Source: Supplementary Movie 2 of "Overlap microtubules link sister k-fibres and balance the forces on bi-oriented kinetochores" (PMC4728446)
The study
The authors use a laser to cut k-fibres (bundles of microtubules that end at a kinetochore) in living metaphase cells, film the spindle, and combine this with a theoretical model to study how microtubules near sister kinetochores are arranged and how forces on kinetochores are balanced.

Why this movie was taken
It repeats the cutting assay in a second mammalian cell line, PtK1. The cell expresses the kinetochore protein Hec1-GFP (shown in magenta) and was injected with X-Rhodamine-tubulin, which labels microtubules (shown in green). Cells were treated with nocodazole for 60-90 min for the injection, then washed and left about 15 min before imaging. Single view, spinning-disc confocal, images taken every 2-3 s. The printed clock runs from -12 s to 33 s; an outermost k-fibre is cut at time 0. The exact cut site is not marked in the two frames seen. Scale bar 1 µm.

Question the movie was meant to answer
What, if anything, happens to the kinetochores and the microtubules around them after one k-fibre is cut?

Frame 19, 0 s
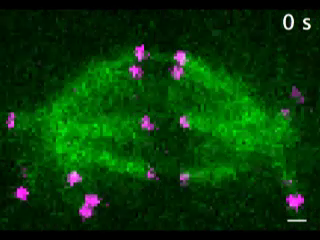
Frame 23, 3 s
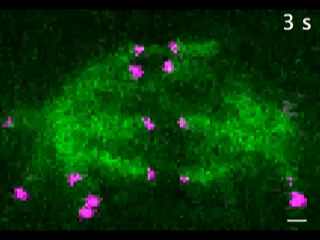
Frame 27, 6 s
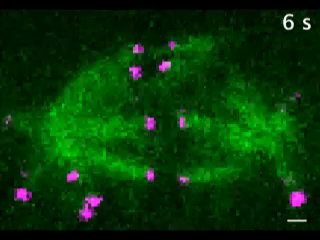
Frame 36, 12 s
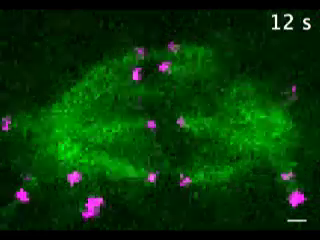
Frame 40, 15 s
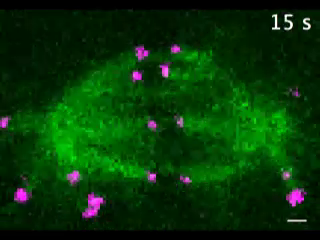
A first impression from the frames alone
Pair with a visible bridge recoils less and takes its sister outward; pair with no visible bridge recoils more and its sister stays put. Seen: before the cut, thin tubulin joins the outermost sisters, while the space between the neighbouring sisters is dark. After the cut the outermost spacing falls from about 2.1 to 1.8 µm, and the uncut-side sister moves outward by roughly 0.2-0.3 µm along with the cut-side one. The neighbours shorten from about 2.2 to 1.5 µm. Their cut-side kinetochore swings outward by about 0.3 µm, but its sister hardly moves outward. Inference: a bridging bundle would both carry the swing to the sister and, by resisting compression, limit recoil, so the two pairs form an accidental comparison inside one spindle. Other explanations: the neighbour's bridge lies out of focus, its k-fibre was less bent because it is more interior, or the laser damaged its k-fibre or bridge differently.

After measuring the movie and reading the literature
Neighbouring chromosome pairs recoil differently; cause untested
In one dividing cell, after a laser cut, the outermost chromosome pair swung outward on both sides while the pair next to it mainly snapped shorter, but with one pair of each kind, and a third pair shortening as well, this cell cannot show whether a microtubule bridge makes the difference.

The tests that would decide the cause could not be made here: the two fibres are not resolved before the cut, so their curvature cannot be compared, and there is one pair of each kind in one cell.

Sister chromosomes in metaphase are pulled by opposing microtubule bundles, the k-fibres. The source paper argues that a bridging bundle spans the gap between sister kinetochores and resists their tension. The first reader saw two adjacent pairs beside one cut, only one with a visible bridge, and proposed that the bridge limits recoil and carries the sister outward.

The movements are real. At 3-9 s the outermost pair shortened by 0.38 µm and the neighbour by 0.71 µm in 18 of 18 tracking settings. The outermost sister moved 0.22 µm outward; the neighbour's did not (-0.05 µm). Gap tubulin is also different: a fitted band of 43-45 grey levels against 9-10. So an equal, in-focus bridge is excluded at the neighbour, but a weak one, ordinary for PtK1 cells where bridges average 20% of the bundle signal, is not.

Several measurements go against the proposed cause. Both cut-side kinetochores travelled similar distances (0.83 and 0.74 µm), and both pairs turned about 15 degrees, whereas the paper's Fig. 4b links thicker bridges to more tilt. The recoil difference is gone by 30-33 s. The middle pair, with no visible cut, shortened by 0.33-0.38 µm in the same window, as much as the outermost; damage or defocus may contribute. Middle and bottom pairs both lack a significant band, yet only the middle one shortened.

Both fibres were probably cut, although the paper speaks of one: a second stub ridge is found at 4 of 6 time points, clearly at three.

The full pattern repeats in 0 of 4 other movies. In Movie 3, the only one that could be tracked, the neighbour shortened and the outermost pair did not at first, but both neighbour sisters moved outward, and the spacings met by the end.

Fig. 1j shows this cell and draws only the outermost pair. I found no comparison with the neighbour in the text, figures and supplement read. The nearest test elsewhere is in PtK2 cells, where PRC1 depletion makes the sister k-fibre follow less and raises the spacing under pulling. What is left as new is a single side-by-side record.

I favour geometry and cut position (about 45%), then bridge strength (25%) and unequal damage (20%). Single cuts with z-stacks and matched curvature would test this.

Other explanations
1. Bridge strength sets both effects, about 25%. For: gap band 43-45 vs 9-10 levels; sister carried along; spacing part in Movie 3; PRC1 loss weakens sister coupling in PtK2. Against: n=1 vs 1; in the source's Fig. 4b thicker bridges go with more tilt after cutting, but here both pairs tilt about 15 deg; the neighbour's weak band may be an ordinary PtK1 bridge (about 20% of bundle signal); middle and bottom pairs, neither with a significant band, respond differently from each other; the recoil difference does not last.
2. Unequal laser damage, a partly cut neighbour, or different attachment, about 20%. For: neighbour stub poorly resolved; middle k-fibre tubulin dips 2-3 µm from the kinetochore after the cut, so the shot may have reached further inward. Against: no damage mark resolved.
3. Tilt or defocus shortening the projected distance, about 8%. For: middle-pair Hec1 fades, so its late value is unsafe; single view. Against for the neighbour: its spots stay bright.
4. Tracking, drift or codec artefact, about 2%. Against: 18 of 18 settings agree; bottom pair moves 0.06 µm.

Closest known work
Nearest: PMC7117910 (passages opened), PtK2 microneedle pulling. Sister but not neighbour k-fibres are tightly coupled; with PRC1 RNAi the sister k-fibre moves less and interkinetochore distance is higher. Same: a PRC1-dependent link carries movement to the sister and limits spacing change. Differs: pulling instead of cutting, and groups of cells instead of two pairs in one spindle.
PMC4728446 (opened): same cell and same general idea; outermost pair only.
PMC7924949 (passages opened): acute PRC1 removal thins bridges and lowers interkinetochore distance, inner and outer pairs plotted; no k-fibre cut in the passages read.
PMC5845649 (passages opened): review; cites Milas and Tolic 2016 on stub length, title only, not opened.
PMC9642996: abstract opening only.
Left as new: only the side-by-side record of two adjacent pairs in one spindle, n=1.

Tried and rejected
Tracking artefact: rejected in 18 of 18 settings. Whole-spindle drift: rejected at 3-9 s. Lasting difference in recoil: rejected. Equal in-focus bridge at the neighbour: rejected. No bridge at all at the neighbour: not shown. Shorter neighbour stub as cause: not supported, but weak; the ray search hit its angle limit at 3-9 s, and usable half-falls are 1.9-2.8 µm against 2.1-2.5 µm for the outermost. Curvature of each fibre before the cut: tried, not resolvable. Full repeat in Movie 3: failed for sister behaviour.

